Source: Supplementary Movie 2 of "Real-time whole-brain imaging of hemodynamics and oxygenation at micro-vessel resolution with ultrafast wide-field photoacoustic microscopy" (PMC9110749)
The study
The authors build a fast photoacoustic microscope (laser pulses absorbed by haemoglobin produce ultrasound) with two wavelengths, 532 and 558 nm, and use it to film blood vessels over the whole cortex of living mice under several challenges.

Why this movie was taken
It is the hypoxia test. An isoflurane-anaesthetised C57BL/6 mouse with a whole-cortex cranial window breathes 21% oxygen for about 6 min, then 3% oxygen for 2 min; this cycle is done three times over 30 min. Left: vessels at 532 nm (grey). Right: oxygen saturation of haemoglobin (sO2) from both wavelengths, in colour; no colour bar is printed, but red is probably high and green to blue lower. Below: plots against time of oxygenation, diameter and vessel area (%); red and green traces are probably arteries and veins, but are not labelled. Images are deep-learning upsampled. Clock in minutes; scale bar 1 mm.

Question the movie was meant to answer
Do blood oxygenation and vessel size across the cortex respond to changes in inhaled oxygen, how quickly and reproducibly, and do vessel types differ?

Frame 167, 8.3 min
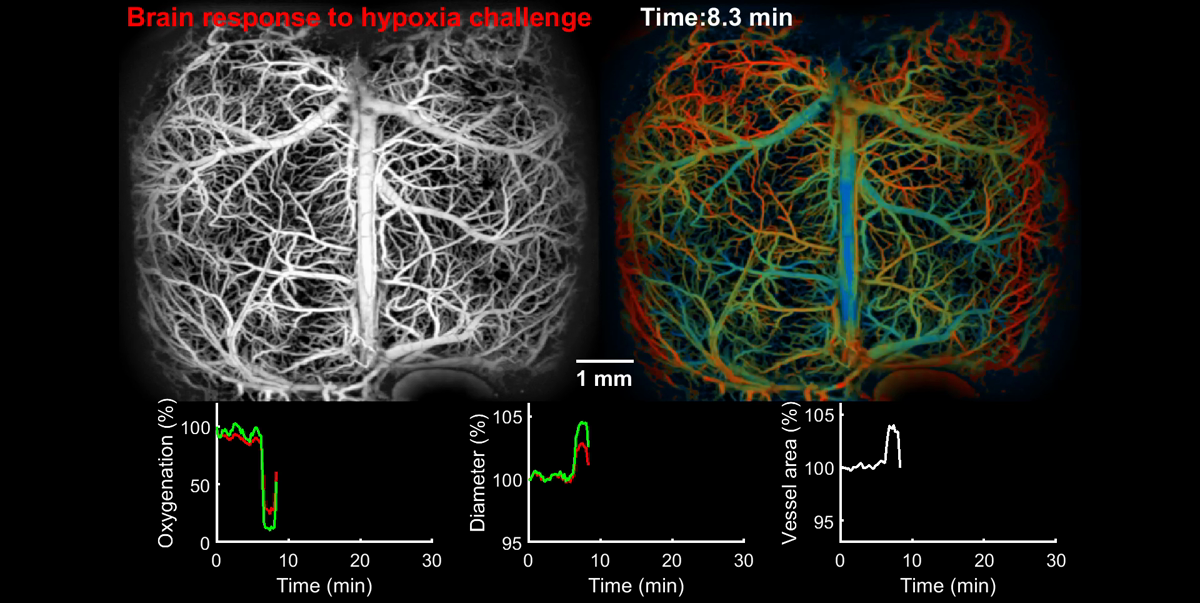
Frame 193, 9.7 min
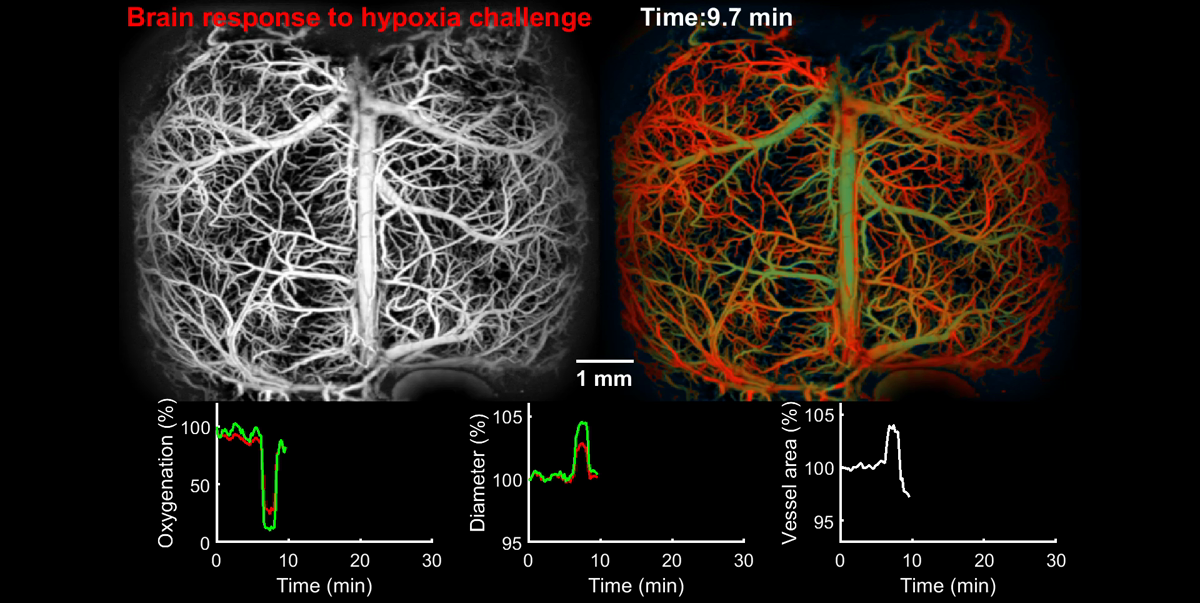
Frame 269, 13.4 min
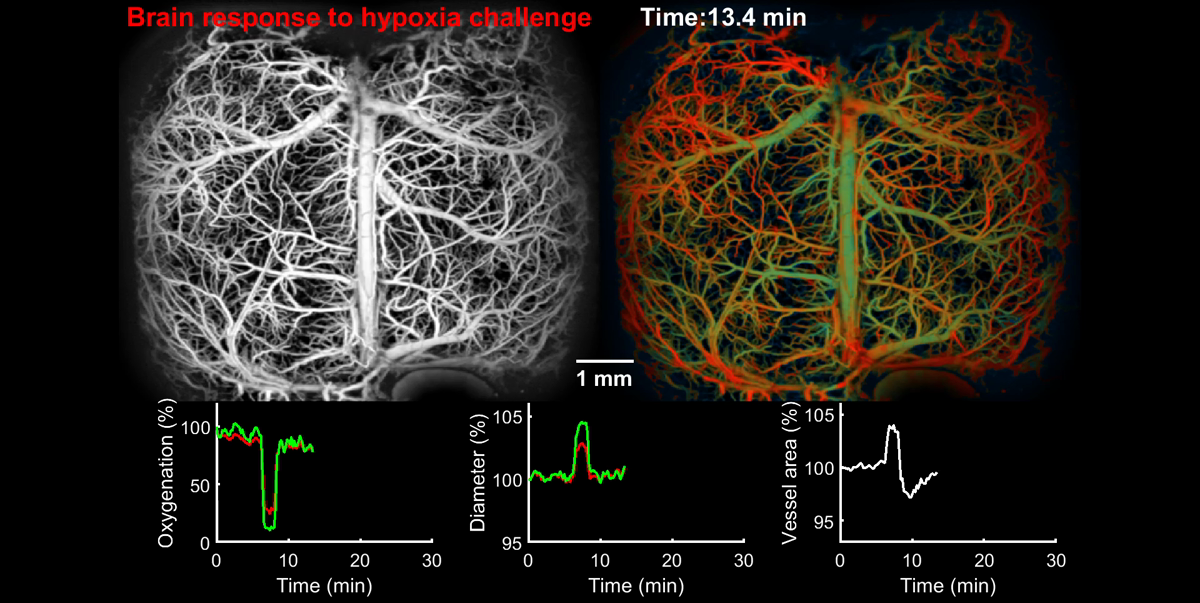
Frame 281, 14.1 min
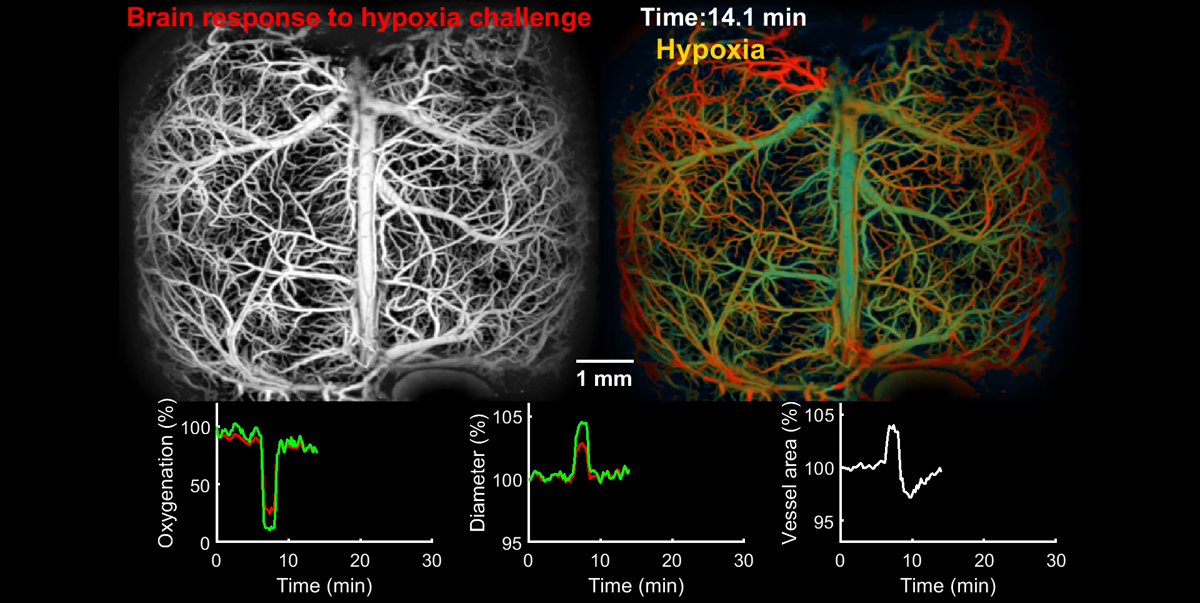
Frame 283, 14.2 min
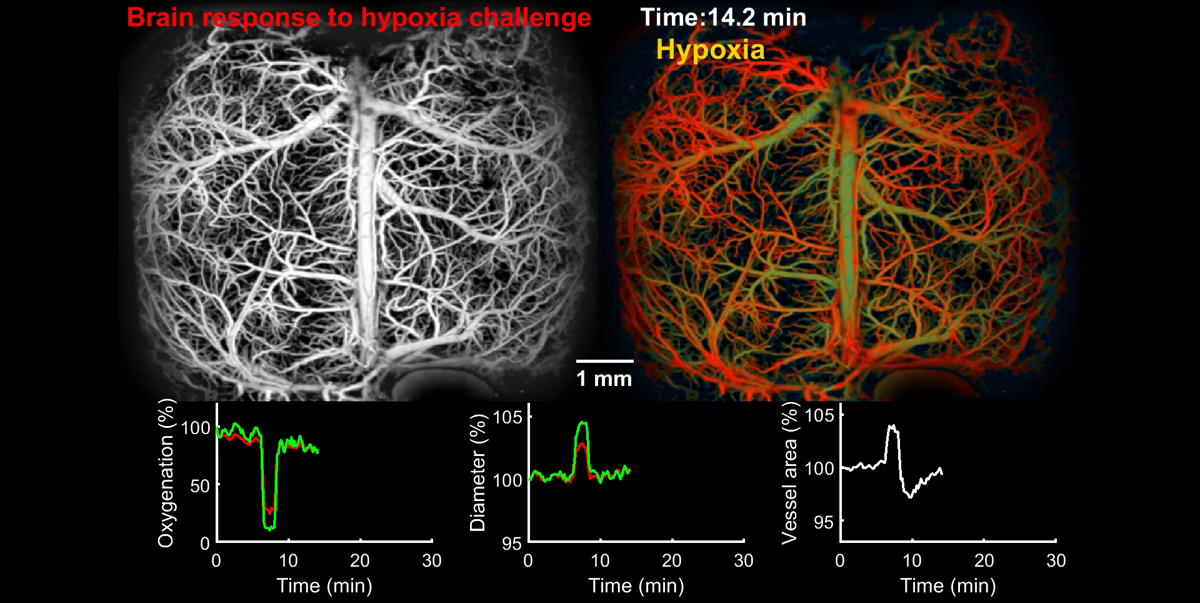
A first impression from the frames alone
Total vessel area undershoots after every hypoxia and ratchets downward while mean diameter is restored. Seen: area falls to about 97, 96.4 and 95.3% after the three challenges, climbs back only slowly, and ends near 97.4%. Both diameter traces return to within about 0.5-1% of baseline. Each challenge starts before the previous undershoot has recovered. Inference: the lost area lies in vessels that drop out of the count, not in the calibre of those still measured. Fine vessels may carry fewer red cells or be constricted (pericyte tone, low CO2, low pressure). If real, this is a cumulative microvascular under-filling that mean diameter and oxygenation miss. Weaker signal against a fixed detection threshold would look the same.

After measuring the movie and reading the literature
Imaged vessel area dips after each low-oxygen spell
After each of three low-oxygen spells the imaged vessel area of the mouse cortex dipped below its starting level; in the one mouse shown, a few fine vessels faded while wider ones did not, but the same vessels were also faint before any low oxygen, so the cause is unknown.

The dip is real in the curve and in the pictures. After each of three hypoxias, plotted vessel area falls to 97.4, 96.8 and 95.6% of baseline while plotted diameters sit at 100-101%. The paper prints this same curve as Fig. 3i, a mean of four mice, and its text discusses only the rise. So the core observation is in the source, undescribed.

The contrast with diameter is less puzzling than it looks. Diameter came from selected arteries and veins; area came from the whole cortex. Fine vessels were never in the diameter trace.

What is lost in the mouse shown? Area above a fixed grey level dips to about 96% all three times. The nadir hardly deepens; recovery becomes less complete. Losses are patchy, and the maps agree between cycles (r 0.52-0.55; shifted maps at most 0.13). Some fine parallel vessels in the left medial cortex visibly thin, refill in hypoxia and thin again.

A count of segments keeps this in proportion. Of 438 fine segments, 8, 10 and 18 fade by over a fifth in the three undershoots, 6 in all three; no wide segment of 155 does. Hardly any vanish. Most of the lost area is dimming at vessel edges and in the hazy background between vessels. The reader's idea that vessels drop out is therefore right for a few fine vessels and wrong as a full account.

The most important result goes against a hypoxic cause. In the first half-minute, before any hypoxia, 20 fine segments were just as faint, including 5 of the 6 repeaters. The same patch also brightens most during hypoxia. It is a place where signal swings easily for more than one reason. The published curve is flat at that time, so the displayed image is not the same measure as the published one.

Three causes remain. Red-cell content or calibre of fine vessels may fall after reoxygenation; the authors invoke microvessel constriction for a similar mismatch after SNP. The brain may move slightly in depth against a fixed focus. Contrast scaling and upsampling may exaggerate a small fall. The gas-locked timing, 3 of 3, favours something physiological, but movement with brain volume is physiological too. Uniform laser drift and oxygen-dependent absorption fit poorly.

A rat study saw blood volume rise in hypoxia and return to control, without a dip, sampling in ten-minute steps.

Depth stacks, a constant-oxygen recording from a settled start, and plasma and red-cell imaging with pressure and carbon dioxide would decide. Vessels that narrow or lose red cells at unchanged depth would support the vascular reading; a shifted stack would refute it.

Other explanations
1. Depth or focus shift as the brain swells and sinks (about 30%). For: fine vessels only, fixed patches, same pattern in the opening transient. Against: nothing decisive; cannot be tested on projections. 2. Display contrast, upsampling or segmentation turns a small fall into a larger one, in places that are always unstable (about 25%). For: near loss of the dip with a local threshold; same patches swing up in hypoxia and were low at the start; the published trace is flat where the displayed image rises by 5%. Against: the local measure also nearly loses the hypoxic rise; the timing follows the gas 3 of 3 times. 3. Uniform laser-energy drift (under 5%): would not follow three gas switches or choose patches at matched grey, though the contrast-scaled display cannot exclude a part. 4. Oxygen-dependent absorption (under 5%): patches keep darkening for about 1-2 min after colour recovers. 5. Spreading depolarisation: no front noticed, not specifically tested.

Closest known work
PMC9110749 (source, opened) is nearest: same curve in Fig. 3i, undescribed; and after SNP, area down about 5% with wider major vessels, explained by the authors as microvessel constriction at low pressure. Left as new: description of the post-hypoxic dip, and its fine-vessel, patchy make-up in one mouse. PMC2409813 (opened): rats with glioma, hypoxia raised contralateral blood volume 49%, which returned to control on reoxygenation; hypotension and hypocapnia during hypoxia. Differs: no undershoot, 10 min steps by MRI, no single vessels. PMC11336909 (opened): no match for hypoxia or undershoot. PMC9259535 and PMC12604857 (abstracts only): hypoperfusion with ischaemic spreading depolarisation, and post-stimulus blood-volume undershoot; related, other triggers.

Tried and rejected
My first draft leaned on widespread drop-out; segment counts do not allow that, so it was narrowed and its probability lowered. Local-threshold and Otsu area barely show or invert the hypoxic rise itself, so they are not used as a negative. Large-vessel grey is flat, but the display pins the bright end. Width measurement in the close-up movie failed (zero and negative widths), discarded. Loss maps sharing one baseline (r 0.73-0.85) are inflated; separate references give 0.52-0.55, and 0.43-0.49 after regressing out the opening transient. With separate references, fading over 20% is 7 (cycle 2) and 10 (cycle 3) of 438, and 10 at the start. Frame differences jump every 12 frames, probably video key frames, so patch order was not claimed. Literature search covered titles and abstracts only; a failure to find is weak evidence.

